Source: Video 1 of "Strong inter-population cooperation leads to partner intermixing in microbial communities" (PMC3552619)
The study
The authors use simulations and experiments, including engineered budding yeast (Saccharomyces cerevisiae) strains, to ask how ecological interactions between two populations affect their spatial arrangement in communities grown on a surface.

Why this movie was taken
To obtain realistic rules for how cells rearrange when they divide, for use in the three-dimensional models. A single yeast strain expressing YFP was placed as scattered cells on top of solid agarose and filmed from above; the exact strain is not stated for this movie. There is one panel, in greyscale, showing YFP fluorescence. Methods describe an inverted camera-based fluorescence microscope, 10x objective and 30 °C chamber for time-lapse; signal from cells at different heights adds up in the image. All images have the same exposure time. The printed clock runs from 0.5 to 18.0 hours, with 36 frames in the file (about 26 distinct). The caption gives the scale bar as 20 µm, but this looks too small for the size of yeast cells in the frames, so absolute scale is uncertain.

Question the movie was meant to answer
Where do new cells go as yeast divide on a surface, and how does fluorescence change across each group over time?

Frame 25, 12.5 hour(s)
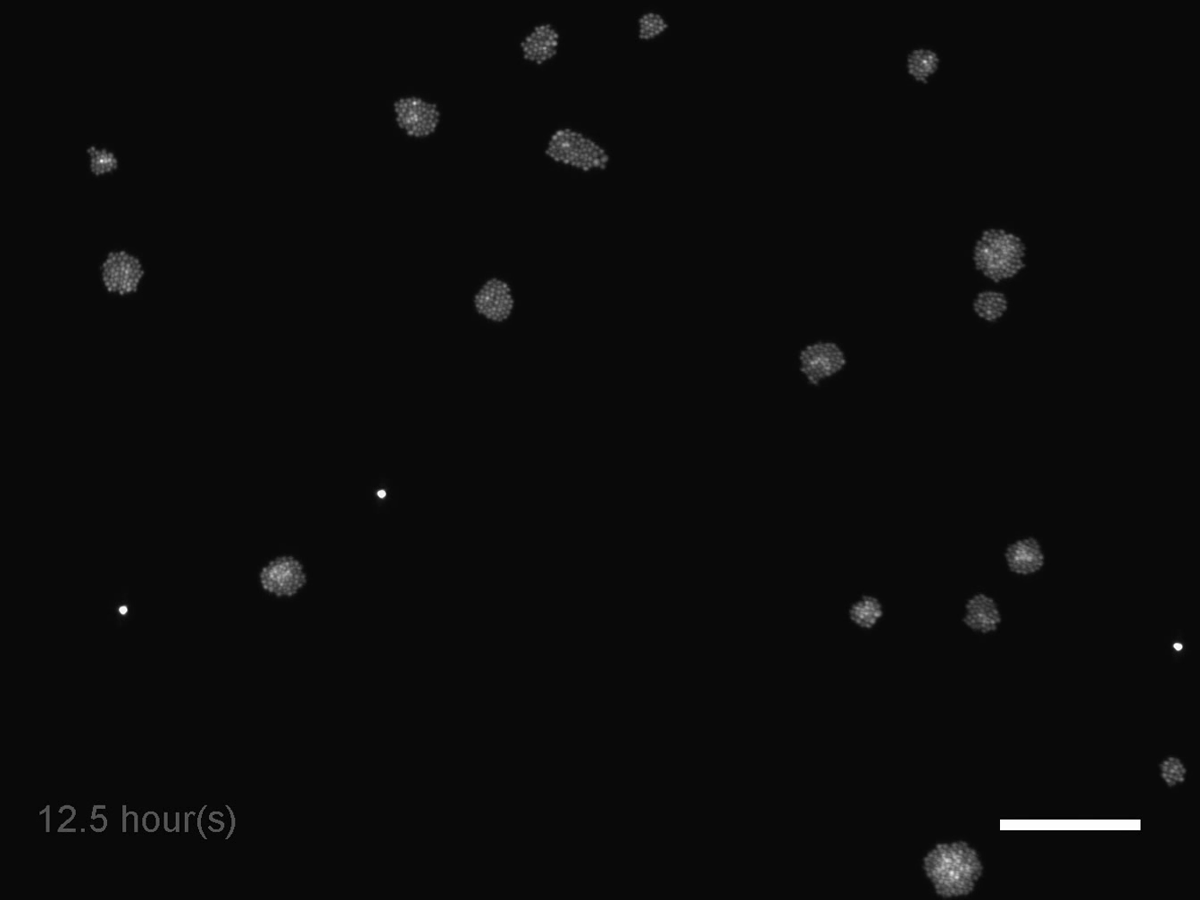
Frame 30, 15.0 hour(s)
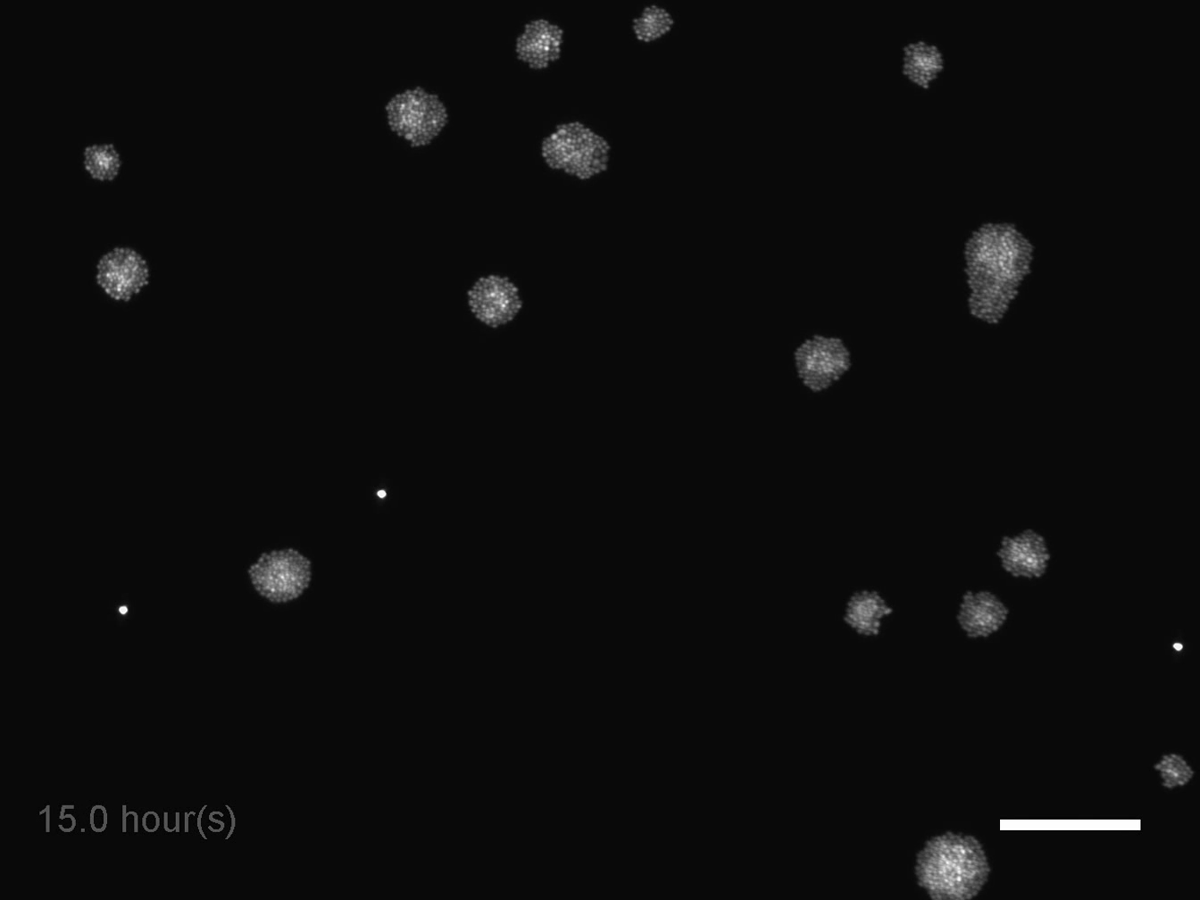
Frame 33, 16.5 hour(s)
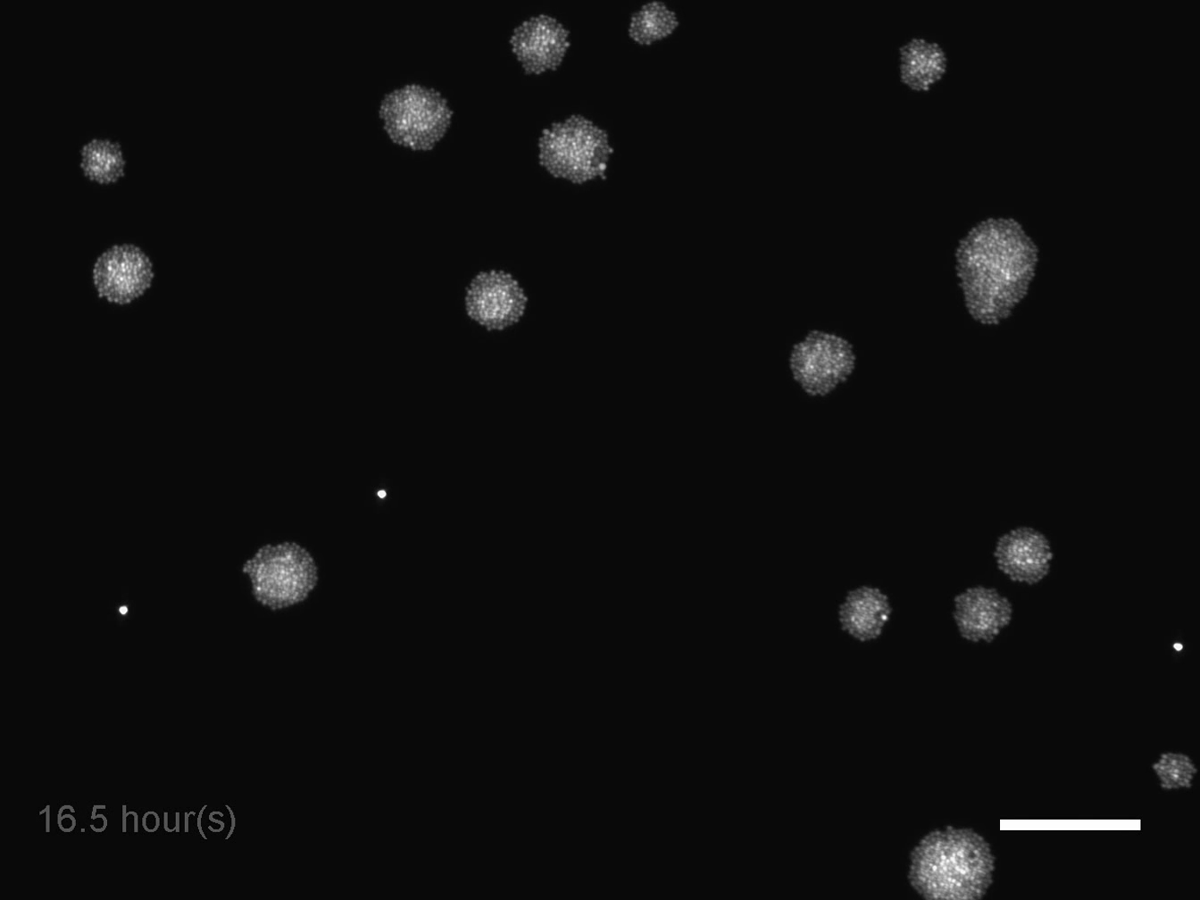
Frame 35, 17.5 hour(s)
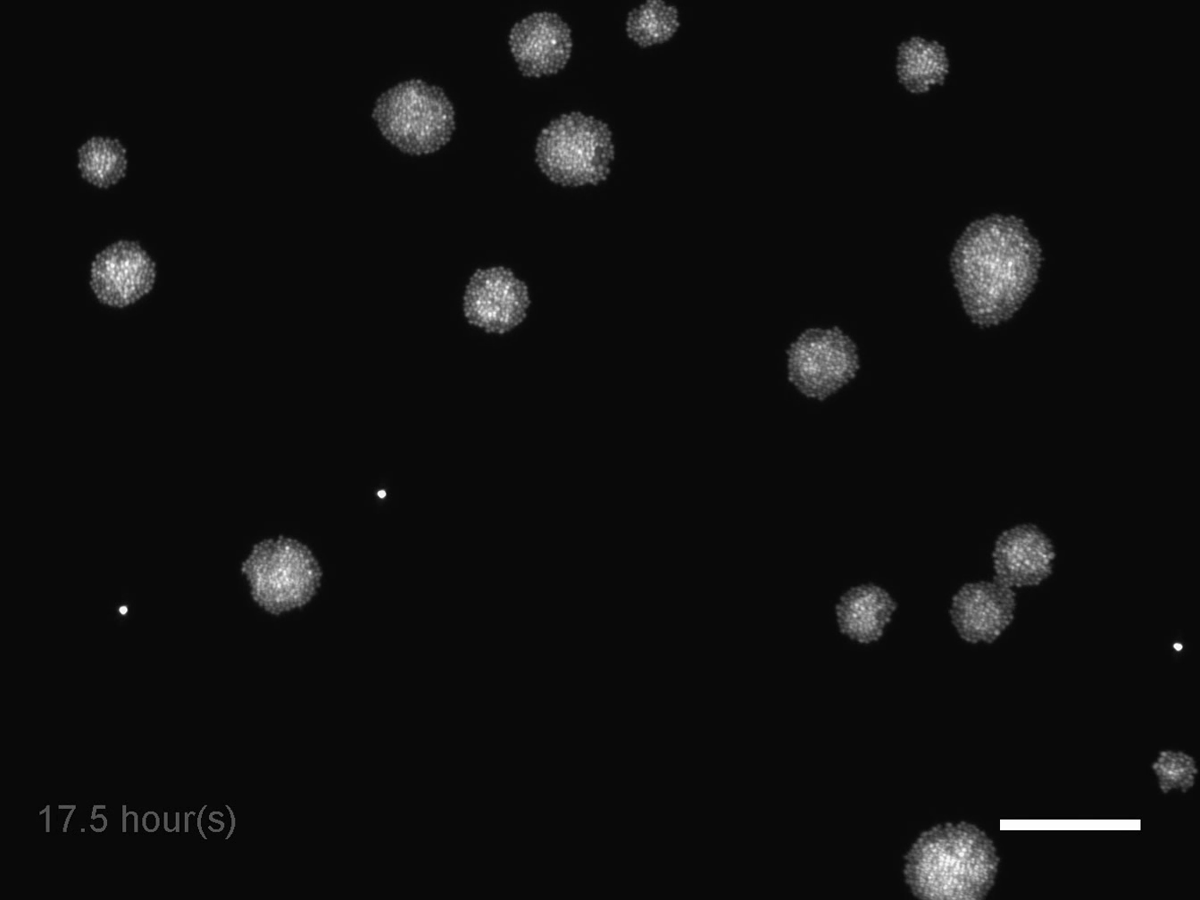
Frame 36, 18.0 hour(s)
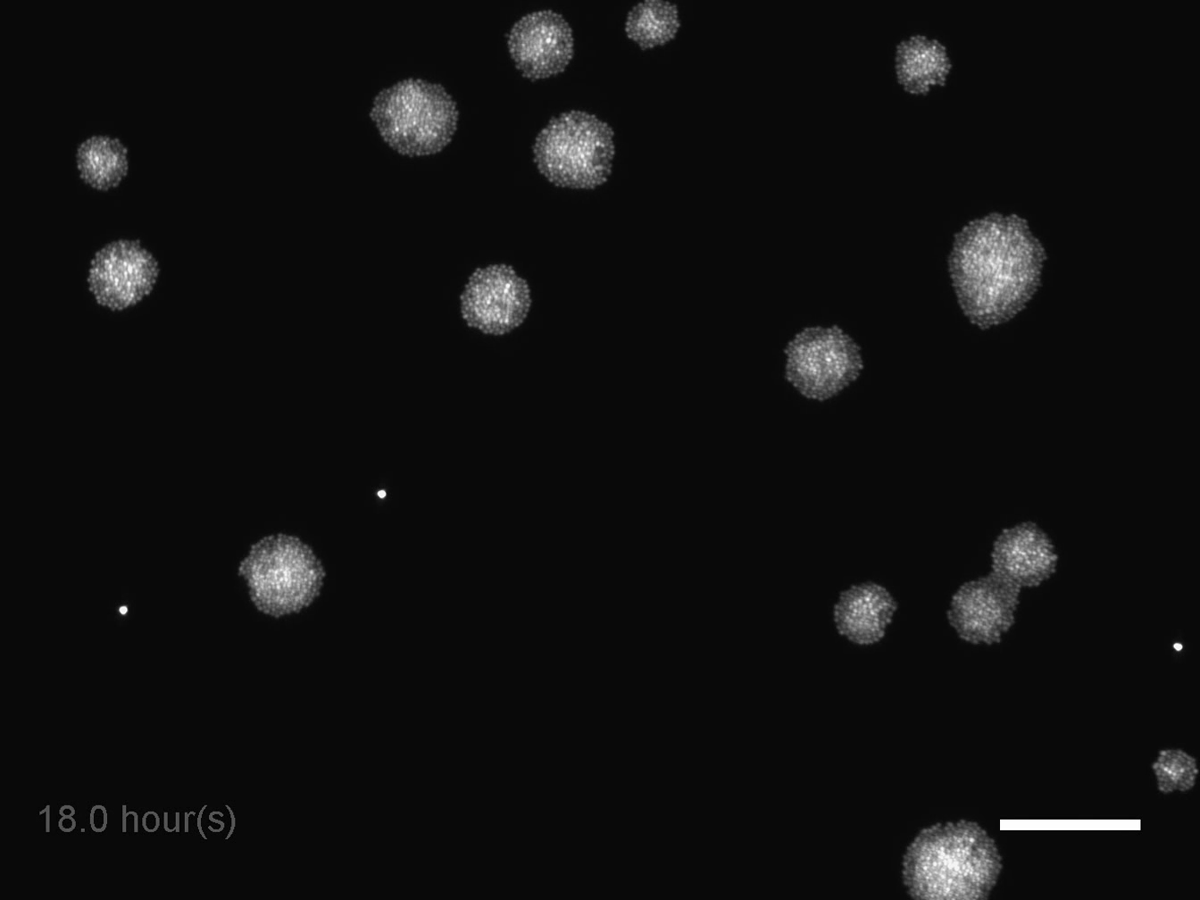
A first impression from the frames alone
After merging, the small lobe's free tip nearly stalls while the neck and flanks widen quickly. Seen: from 13 to about 17 hours the far tip of the small lobe hardly moves. Over the same time the neck fills and the patch goes from bowling-pin to egg shape. Read by eye from the close-ups between 14 and 18 hours, the merged patch widens by clearly more than the nearby unmerged patch does, and lengthens by less, with most of the lengthening at the large-lobe end. Rims that advance equally everywhere would fill the neck but would not hold back the tip. Inference: cells of the small lobe are drawn or steered toward the junction by an effective line tension, for example the meniscus of a shared liquid film or cell-cell adhesion, so a merged yeast group behaves partly like a viscous drop. Alternatives are that the small lobe simply has fewer dividing cells pushing its tip, or that its tip cells divide slowly. The notes describe neck filling but not the stalled tip.

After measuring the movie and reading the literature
Neighbouring yeast patches pull together and round up
When small yeast groups on agarose come within about four cell widths, their facing edges advance faster, and once they join their far ends lag while the waist fills in, so the pair rounds up somewhat like merging drops; what pulls them was not tested.

Two yeast patches that meet on agarose do not simply keep growing outward. In the reported pair the small patch's free tip advanced 0.5 px in 2.5 h after joining, while the opposite end advanced 9.3 px, the lobe's flanks 4-5 px each and the neck widened by about 40 px. Rims of eleven unmerged patches advanced 6.3 px on average in the same frames and never below 1.7. The stall is nearly complete to about 15 h, partial to about 17 h, and then ends. Drift, thresholds and repeated frames do not explain it, and both merged pairs brightened as fast as controls, so growth is not missing.

How general is it? Far ends lagged in both Video 1 merges tested and in 18 of 19 in Video 2, at about half the isolated rate, while flanks kept pace. A near-stall is less common, 12 of 38 lobes, and late, large patches show no lag.

The more telling test was made before contact. Choosing neighbours by their present gap, and not by whether they later merge, I compared new ground taken in one frame on the facing and far sides. At gaps of 6-12 px the facing side took 3.5 px against 1.3 in Video 2 (68 of 92 lobe-steps) and 2.8 against 0.8 in Video 1 (10 of 10). The excess shrinks at 12-20 px and is absent at 20-30 px in both movies; raising the threshold strengthens it. A small excess at 30-60 px in Video 2 is unexplained. Pushing by division and adhesion on contact do not predict an effect across a gap.

A friction-and-growth model gives too fast a tip, 4.4 px; fitted line tension brings the first pair close, but not the second pair's later stall. Cells moved toward the junction around contact; no sustained drift followed. The observation is therefore confirmed and the interpretation partly supported: a cohesive pull is likely, a shared water film is its best candidate, and the film itself is untested. Growth biased toward neighbours remains possible.

The source paper uses Video 1 for a division rule illustrated by one isolated colony and Video 2 for population patterns. The closest paper opened shows shared-liquid surface tension holding single E. coli colonies together. Seen here and not found there: faster facing rims before yeast patches touch, and lagging far ends after. Models that place each newborn in the nearest empty site, as this paper's does, leave that out.

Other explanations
1. Pure pushing and friction, no cohesion (about 10%). For: fills the neck and gives the big end unfitted. Against: tip +4.4 (continuum) or 5.1 +/- 1.4 (discs, n=6) v 0.5; cannot act before contact.
2. Direct cell-cell adhesion alone (about 15%). For: could round a joined pair. Against: facing rims speed up across open gaps; my adhesive-disc simulation failed to give the stall (4.7 +/- 2.6, 3.7 +/- 2.2) and slowed neck filling, but may be too jammed to be a fair test. Loose, dim cells in the gap below threshold cannot be excluded.
3. Slow or odd cells at the tip (about 5% as the general cause; likely contributes in pair B). Against for A: no such cells, normal YFP growth, tip later resumes; does not explain 18 of 19.
4. Biased budding or growth toward neighbours through secreted signals (about 8%). For: would also speed facing rims before contact. Against: would not by itself make back rims lag. Not tested at cell level.
5. Nutrient depletion (about 3%): opposite sign; neighbours then appear to repel (PMC5902472).
6. Artefact (about 3%): drift, threshold and frame repeats excluded; blur disfavoured by the stronger contrast at higher thresholds.

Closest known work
Nearest opened: PMC6411370 (passages): E. coli on hard agar have no appreciable attraction to one another and are held by the surface tension of the liquid they share. Same candidate force; differs: bacteria, single colonies, nothing found on pairs. Left as new: speeding of facing rims before contact, and lag of far ends after it, in non-motile yeast.
PMC5902472 (passages): neighbouring colonies appear to repel under nutrient limitation; opposite sign.
PMC3498271 (passages): bacterial microcolonies become near-circular, put down to growth and substrate forces; no merging found.
PMC4263361 (passages): yeast colony expansion; no hits on merging or capillarity.
Abstract only: PMC4616241 (water surface tension restrains B. subtilis), PMC8132470 (pili-driven Neisseria aggregates).
Recalled, not verified and not found by search: work on capillary interactions organising bacterial colonies. If it covers pairs on agar, novelty falls to the yeast case.

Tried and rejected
Against my reading: no sustained cell drift after frame 27; adhesive discs failed; pair B's stall not fitted by tension; no rear lag for late patches and rear/isolated only 0.73 in overlapping windows; stall below 0.25 in only 12 of 38 lobes; unexplained small face excess at 30-60 px in Video 2; at 12-20 px in Video 1, threshold 18, only 11 of 18. Lobe-steps share pairs and frames, so quoted errors are too small.
Rejected: drift, repeats, threshold; reduced growth; constant-speed rims; edge-only growth, which gives a faster tip (8.2 and 4.8 px).
Superseded: the three hand-picked pre-contact pairs and the gap/2 imputation in a check, replaced by a check. First Video 2 script gave no output. Scale bar looks nearer 100 than 20 micrometres, so lengths stay in pixels.

